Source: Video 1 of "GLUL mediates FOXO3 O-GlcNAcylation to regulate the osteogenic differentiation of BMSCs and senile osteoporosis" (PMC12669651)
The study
The authors ask what glutamine synthetase (GLUL) does in the bone-forming differentiation of bone marrow mesenchymal stem cells and in age-related osteoporosis. Part of the work tests, in cell lines, whether GLUL and the enzyme UAP1 associate with the E3 ubiquitin ligase TRIM25.

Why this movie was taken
It is a bimolecular fluorescence complementation (split-YFP) test in cultured human HEK-293T cells. TRIM25 carries YFP residues 1-154 and GLUL carries YFP residues 155-238, both expressed from transfected plasmids. Neither fragment is expected to fluoresce alone; yellow signal is expected where the two fragments come together and rebuild YFP. Panels, judged from the frames: top left, yellow fluorescence; top right, greyscale transmitted-light image of the same field; bottom left, the two merged; bottom right, empty grey. There are 101 frames. No clock or scale bar is visible in the supplied frames, and frame interval, total duration and scale are not stated; whether the focus or field was held constant is also not stated.

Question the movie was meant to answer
Is there reconstituted YFP signal in cells expressing the TRIM25 and GLUL fusions, and if so, where is it and does it change over the recording?

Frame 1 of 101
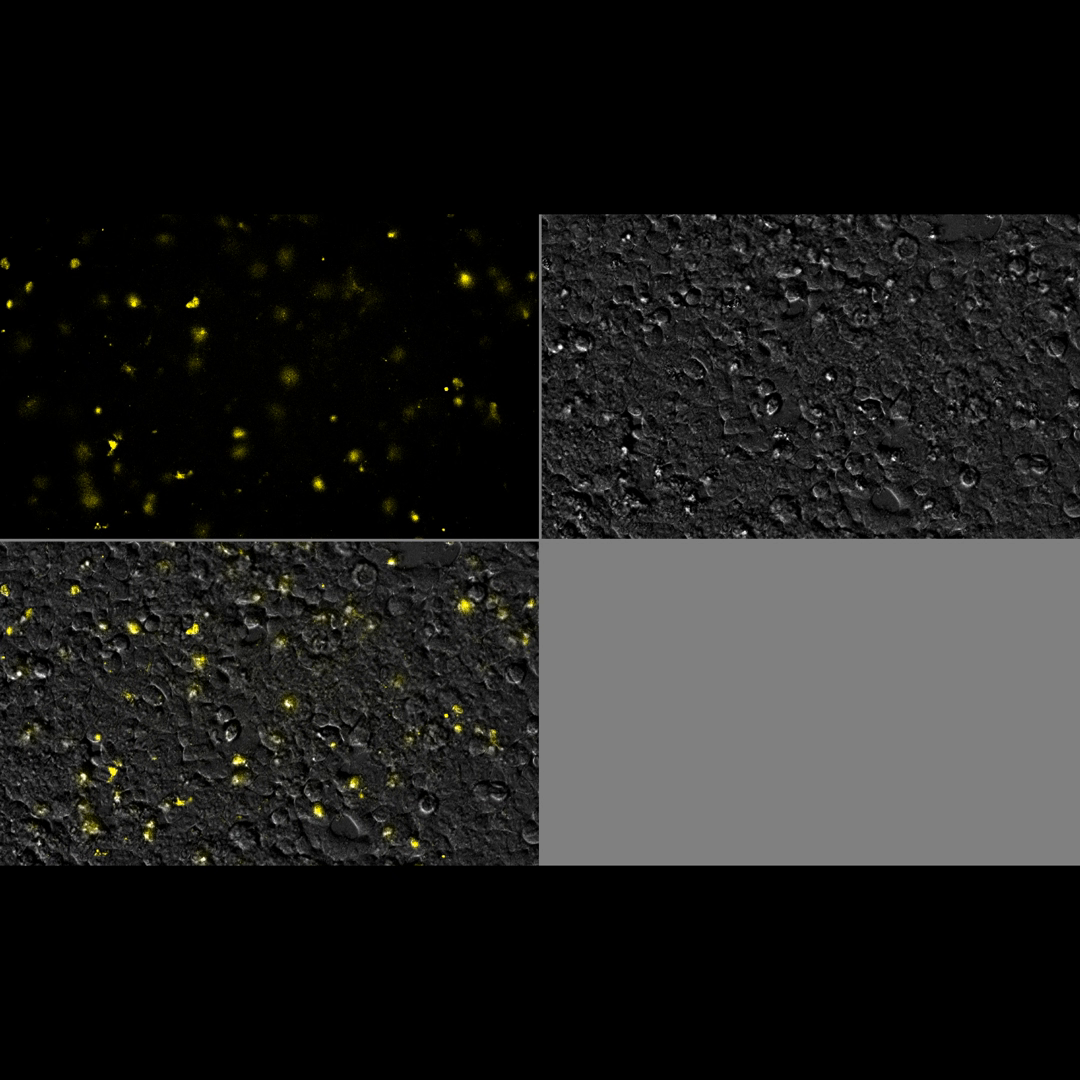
These HEK-293T cells test whether TRIM25 and GLUL come close enough inside a living cell to rebuild YFP. TRIM25 is a mostly cytoplasmic RING E3 ligase that dimerises and transfers ubiquitin to its targets. GLUL is a cytosolic enzyme that assembles into large oligomers and makes glutamine from glutamate and ammonia using ATP. If the two associate, the YFP halves they carry can fold together and the chromophore then matures. In other work this reassembly is slow and largely irreversible, so the signal records accumulated encounters and would not readily show the partners separating.

Reconstituted YFP is probably already present at the start: scattered cells across a crowded layer are fluorescent, while most neighbours are dark. That mosaic fits uneven plasmid uptake, since a cell needs both constructs. Some signal fills diffuse, cell-sized patches, which may be cells above or below the focal plane; some sits in compact, intense or irregular clumps. In the merge, several clumps coincide with small, highly refractile bodies, so aggregated protein or autofluorescence from dying cells could contribute. At this scale I cannot assign the signal to cytoplasm or nucleus, and without a non-interacting control in view, overexpression-driven random complementation also remains possible.

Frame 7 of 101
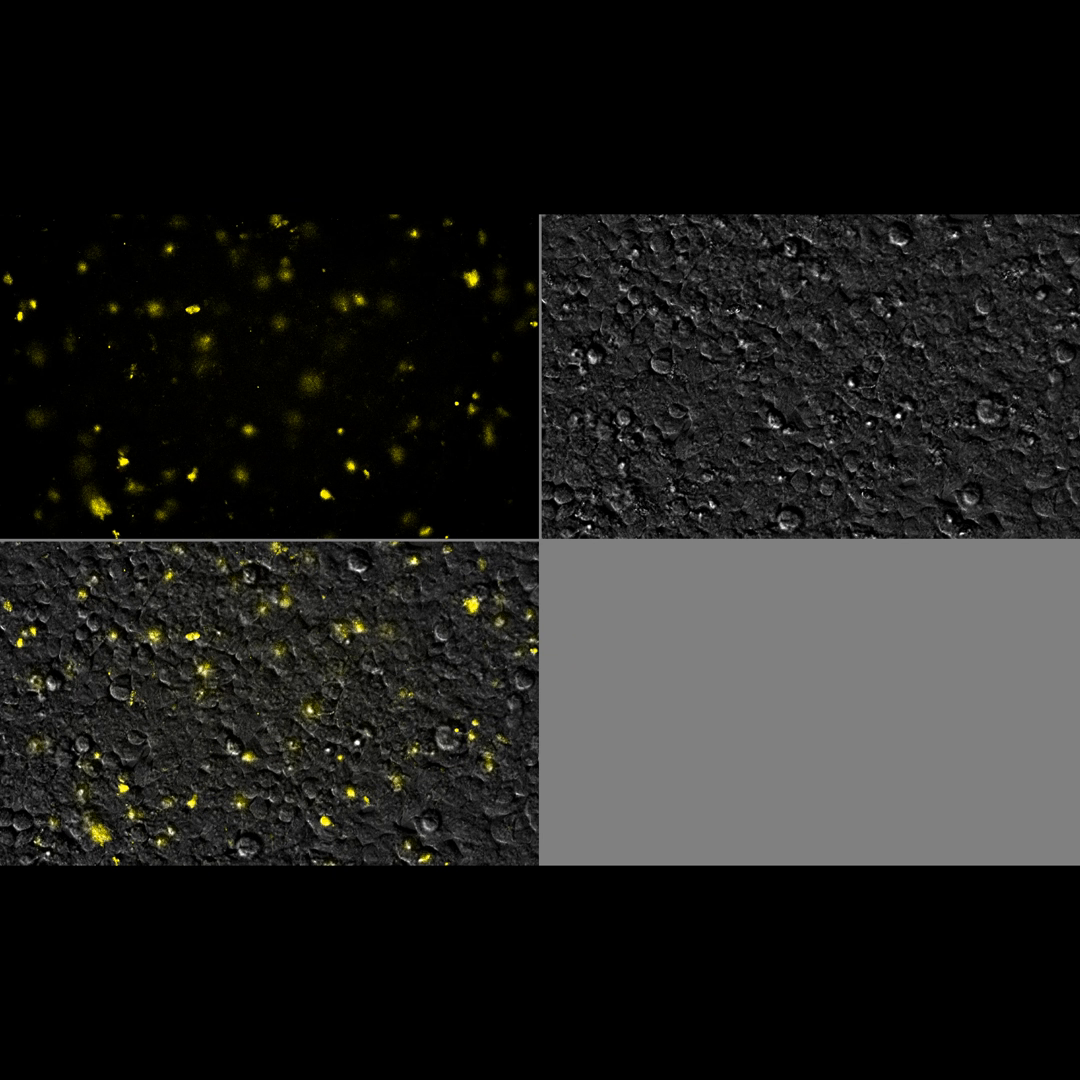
The HEK-293T layer is alive and rearranging, and its YFP signal is rising while most cells stay dark. Summed fluorescence climbs by about two fifths and the fluorescent area by about half; roughly half of the sources that can be followed brighten and a quarter dim. They share a small drift in one direction, but some travel further than their neighbours, so cells or the bodies they carry are also moving. The smooth gaps in the layer become less obvious, probably as cells spread into them, and different cells now stand out as rounded, which could mean mitosis or detachment.

One diffuse patch near the lower left edge brightens steadily and becomes more sharply textured, and a pair of weak patches toward the upper right also strengthens. New TRIM25–GLUL complementation and chromophore maturation could do this, as expected soon after transfection, but so could cells settling into focus, especially as another source near the upper left turns from compact to diffuse. The paper's TRIM25–UAP1 recording brightens over the same frames, so the rise is probably not particular to GLUL. Persistent clumps fit stable reassembled YFP, but equally aggregates or autofluorescent debris.

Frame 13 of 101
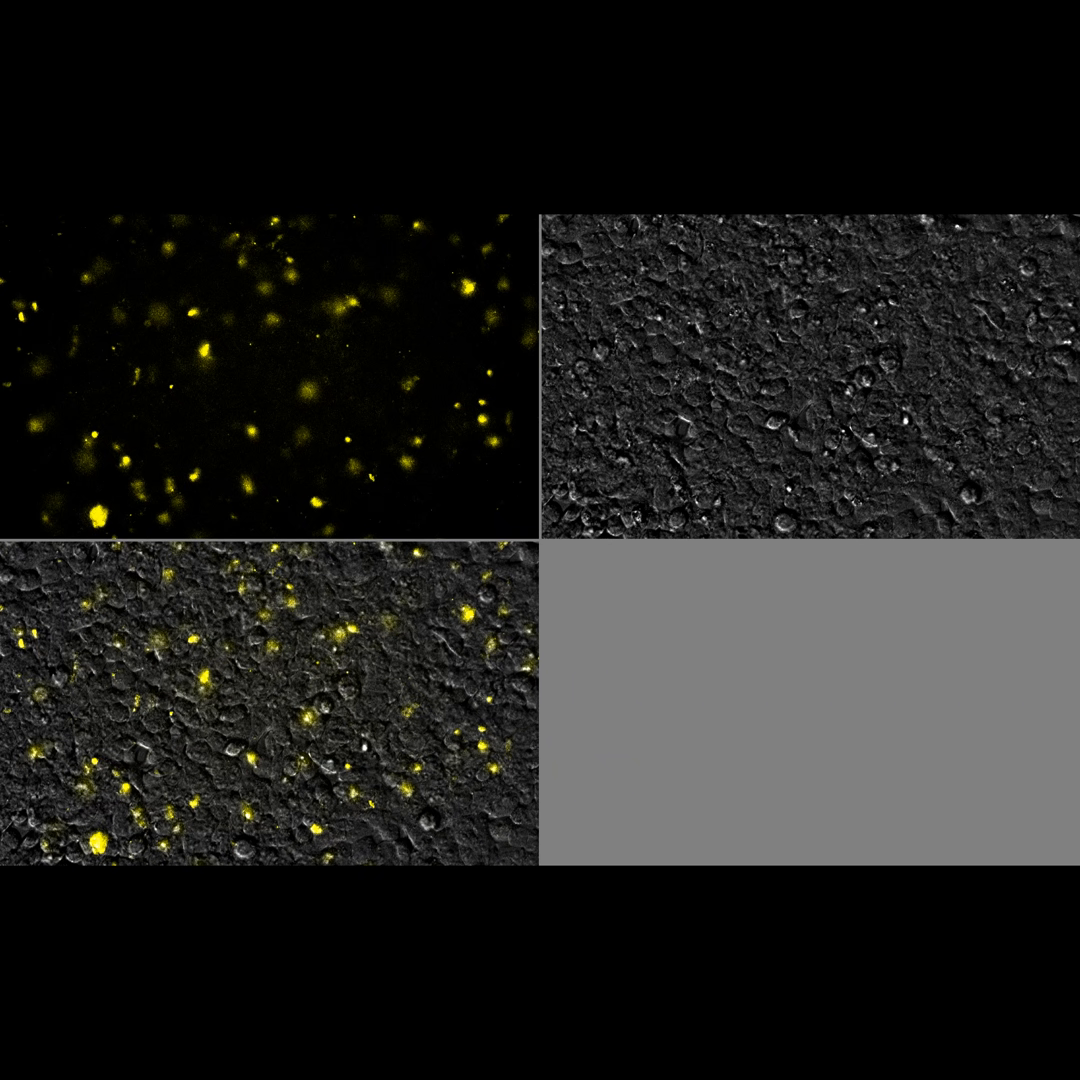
The fluorescent HEK-293T cells are still brightening overall, though each changes in its own way. Summed fluorescence gains about another fifth; more than half of the sources that can be followed brighten and only about one in eight dims. The lower-left cell or cluster brightens mostly in the first few frames, then holds as a compact, intense mass. A source left of centre follows slightly later, turning from a diffuse patch into a bright body. Accumulating TRIM25–GLUL complexes, gathering of reassembled YFP into aggregates, or rounding of the cell could each do this, as could movement into focus.

Over the same interval a compact source in the lower centre becomes diffuse. Since reassembled YFP rarely separates, that is more likely displacement from focus or bleaching than partners dissociating. Opposite changes in different cells argue against a uniform focal shift, but not against cells changing height.

Several large rounded cells lose their sharp outlines, probably by respreading or leaving focus. Most of the layer remains dark, so the gain is confined to a minority, as uneven plasmid uptake predicts. The TRIM25–UAP1 recording rises and levels off at about the same frames, which points to a shared cause such as expression time course, maturation or focus.

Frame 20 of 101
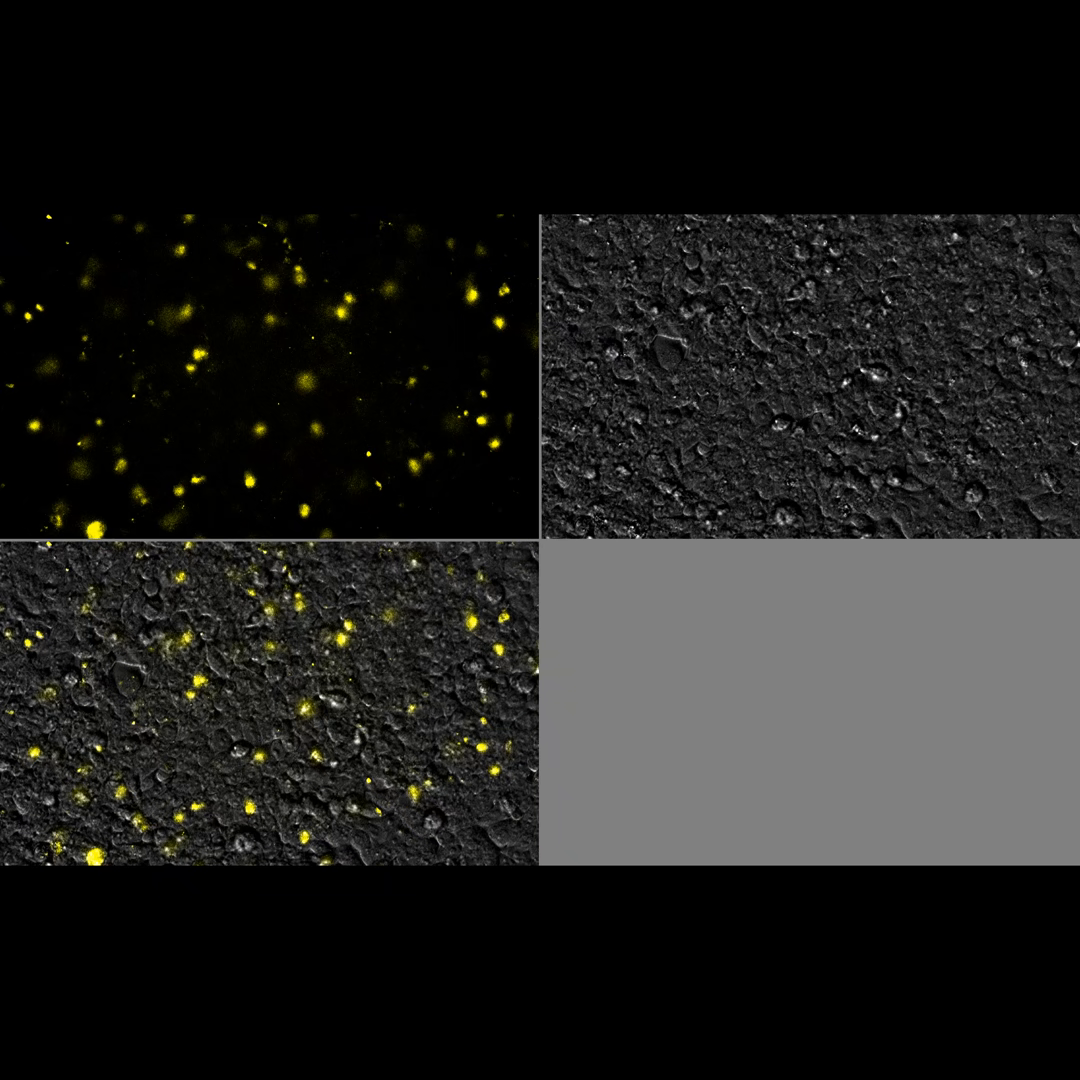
Already fluorescent HEK-293T cells are reshaping and regrouping their signal, while most of the layer stays dark. The bright body left of centre becomes two unequal, adjacent parts midway through the interval and remains so. This could be a rounded cell dividing or fragmenting, or two overlapping cells separating; I see no chromosomes or furrow to decide. Toward the upper right, a diffuse patch beside a small spot sharpens gradually into two compact bodies, and a lower-centre source also condenses. Sources that soften and sharpen suggest changes in cell height or shape more than TRIM25–GLUL association switching on and off. The lower-left mass has drifted to the field edge, so its smaller visible area is not evidence of lost complex.

A smooth area with a raised rim opens in the upper-left layer, probably a retraction gap or a flattened cell. Near the centre, rounded cells give way to irregular refractile material that is largely YFP-negative, so refractile debris alone does not explain the signal, although autofluorescence in some bodies remains possible.

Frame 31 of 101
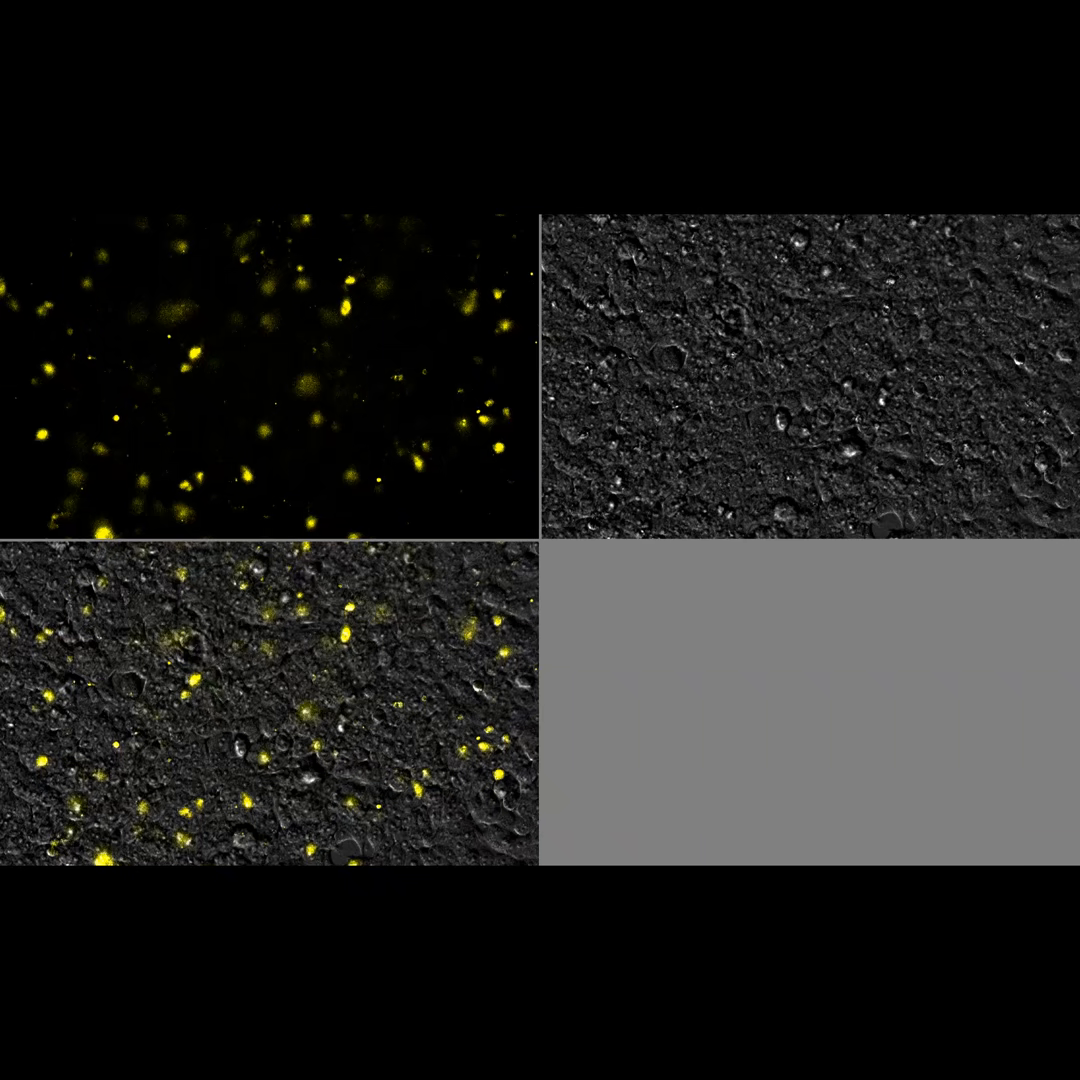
The fluorescent HEK-293T cells keep moving relative to one another and on balance lose signal, with no spread of TRIM25–GLUL complementation to the dark majority. Summed fluorescence falls by about 15%, part of it in one step late in the interval, and nearly half of the sources that can be followed dim. Reassembled YFP should not come apart, so defocus, bleaching or turnover explains this better than partners separating.

Two touching sources above centre draw apart gradually, with a dark gap between them by the end. The smaller moves furthest, so these are probably neighbouring cells or detached bodies separating. The unequal pair left of centre stays together without becoming two similar, respreading daughters, which makes division less likely there.

A diffuse patch at the far left condenses around mid-interval and stays compact, while a compact source at the upper right softens and broadens. Cell rounding, respreading and height changes could explain both without new YFP assembly.

The smooth, rimmed area contracts to a rounder outline, fitting a closing gap or a rounding cell. The central refractile material disperses early, probably as loose debris, while another refractile, YFP-negative body appears nearby late on. Most of the layer looks flatter, through spreading or a focus change.

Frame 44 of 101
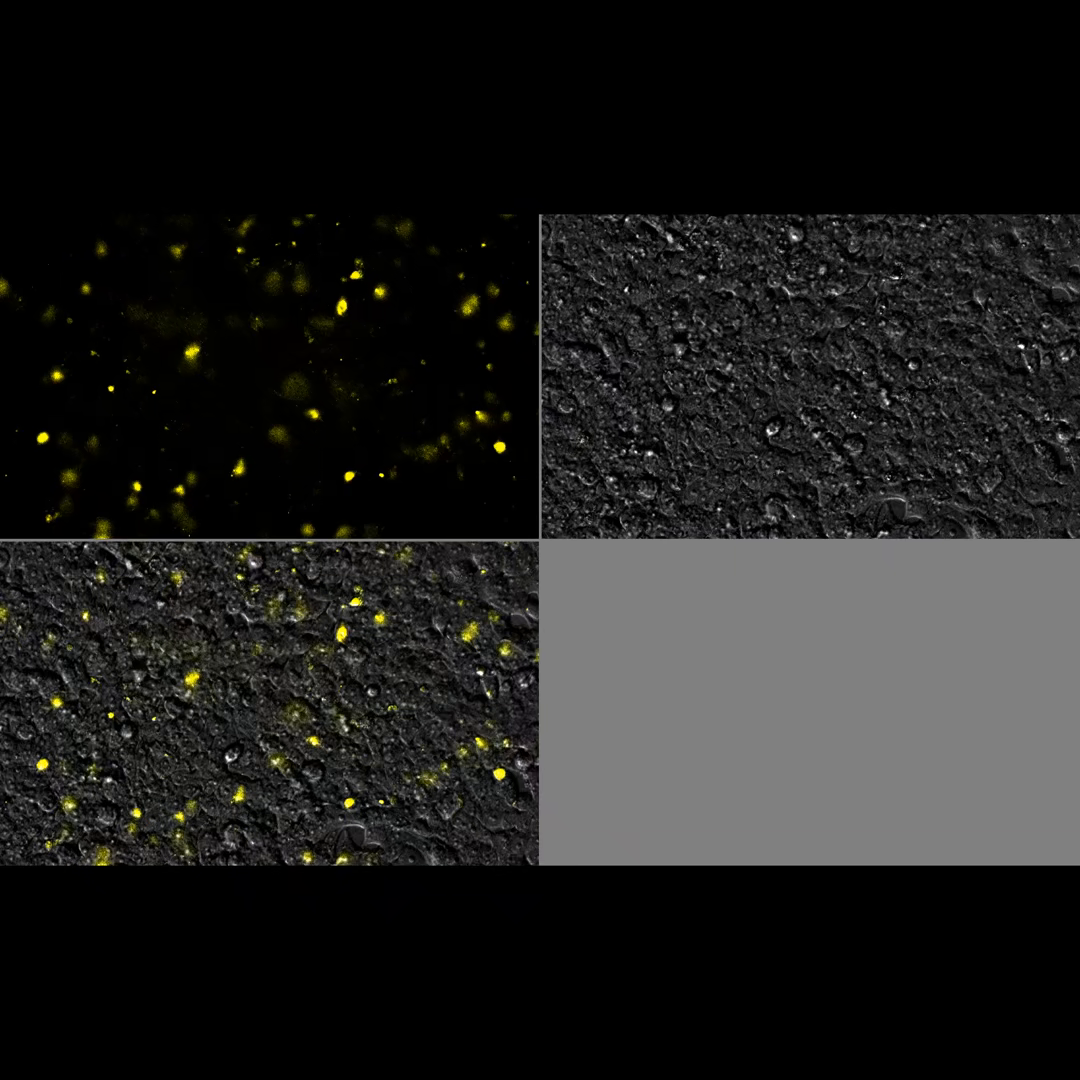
The fluorescent HEK-293T cells keep redistributing their signal, again with no clear recruitment of the dark majority. A diffuse source in the lower centre condenses early into an intense body and stays that way, and a weak patch above and right of centre sharpens more gradually. Meanwhile an elongated lower-right source spreads into a faint patch by mid-interval and does not recover. Rounding, spreading and changes in height probably explain these opposite shifts better than TRIM25–GLUL binding and release.

The lower-left mass softens and dims while still in view, so field drift alone cannot account for its loss; defocus, bleaching, dispersal or protein turnover could. The unequal pair left of centre is last seen as one irregular body, suggesting overlap or regrouping rather than division. A small compact body travels steadily past slower neighbours, fitting a motile cell or loose debris.

The upper-left rimmed area disappears early, while a smooth, arc-rimmed area enlarges late at the lower edge, probably through local retraction or spreading.

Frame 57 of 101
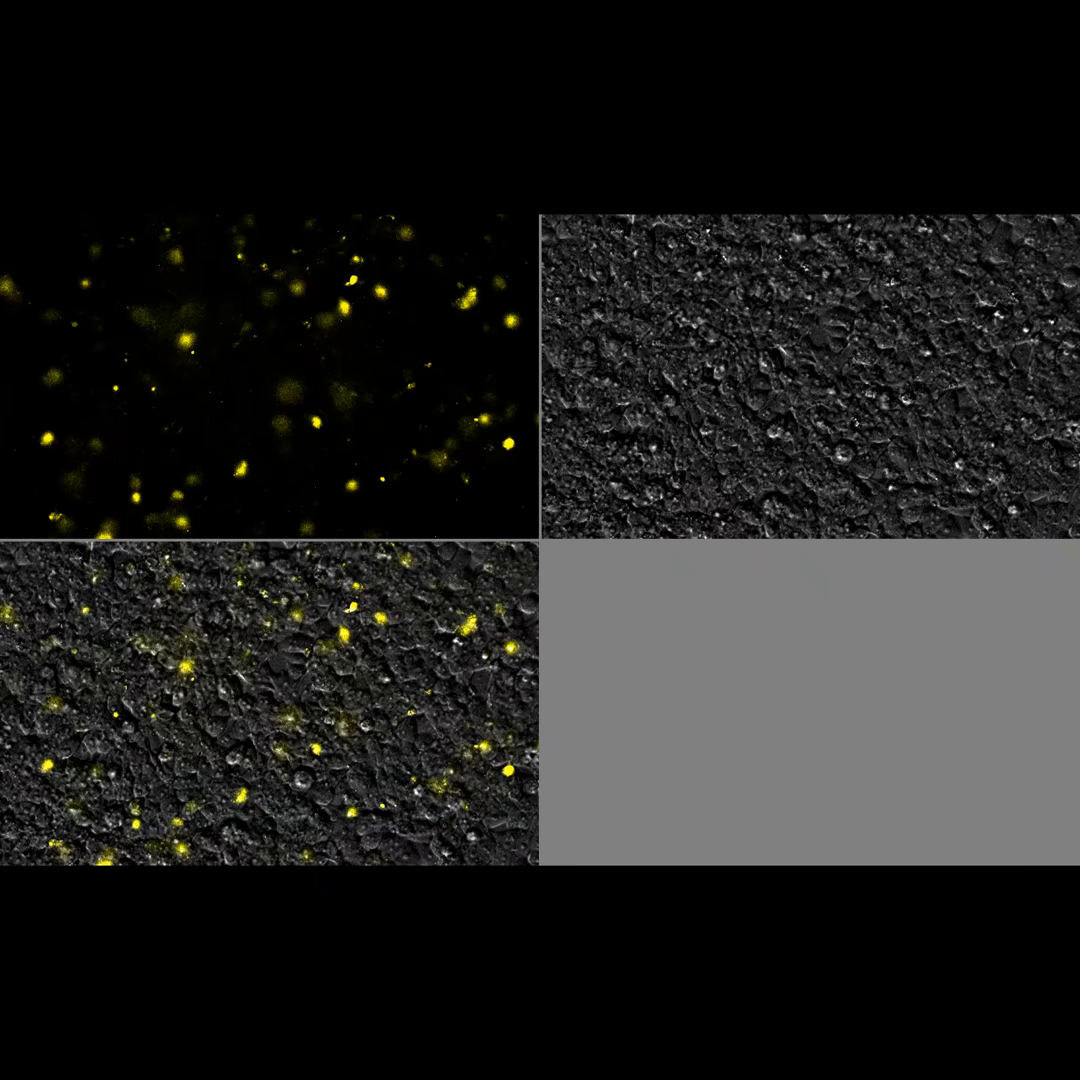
The transfected HEK-293T cells keep shifting their signal between compact and diffuse forms, without visible recruitment of the dark majority. The far-left compact source becomes a faint patch and the lower-centre body, intense at the start, gradually shrinks and dims, while a diffuse lower-left patch condenses by mid-interval. A broad, weak patch also emerges just right of the diffuse central one. New TRIM25–GLUL complementation could produce that patch, but so could a fluorescent cell changing height; bleaching, dispersal or turnover could contribute to the losses.

Above centre, a bright body separates from a smaller partner by mid-interval, suggesting overlapping cells or fragments moving apart. The irregular source left of centre shifts against the general drift and softens into one rounder body with a small spot beside it, so it is still reshaping.

The layer becomes more cobblestone-like midway, through closer packing, rounding or a focus change. The lower-edge smooth area disappears, while another opens above centre, probably where cells locally retract or flatten.

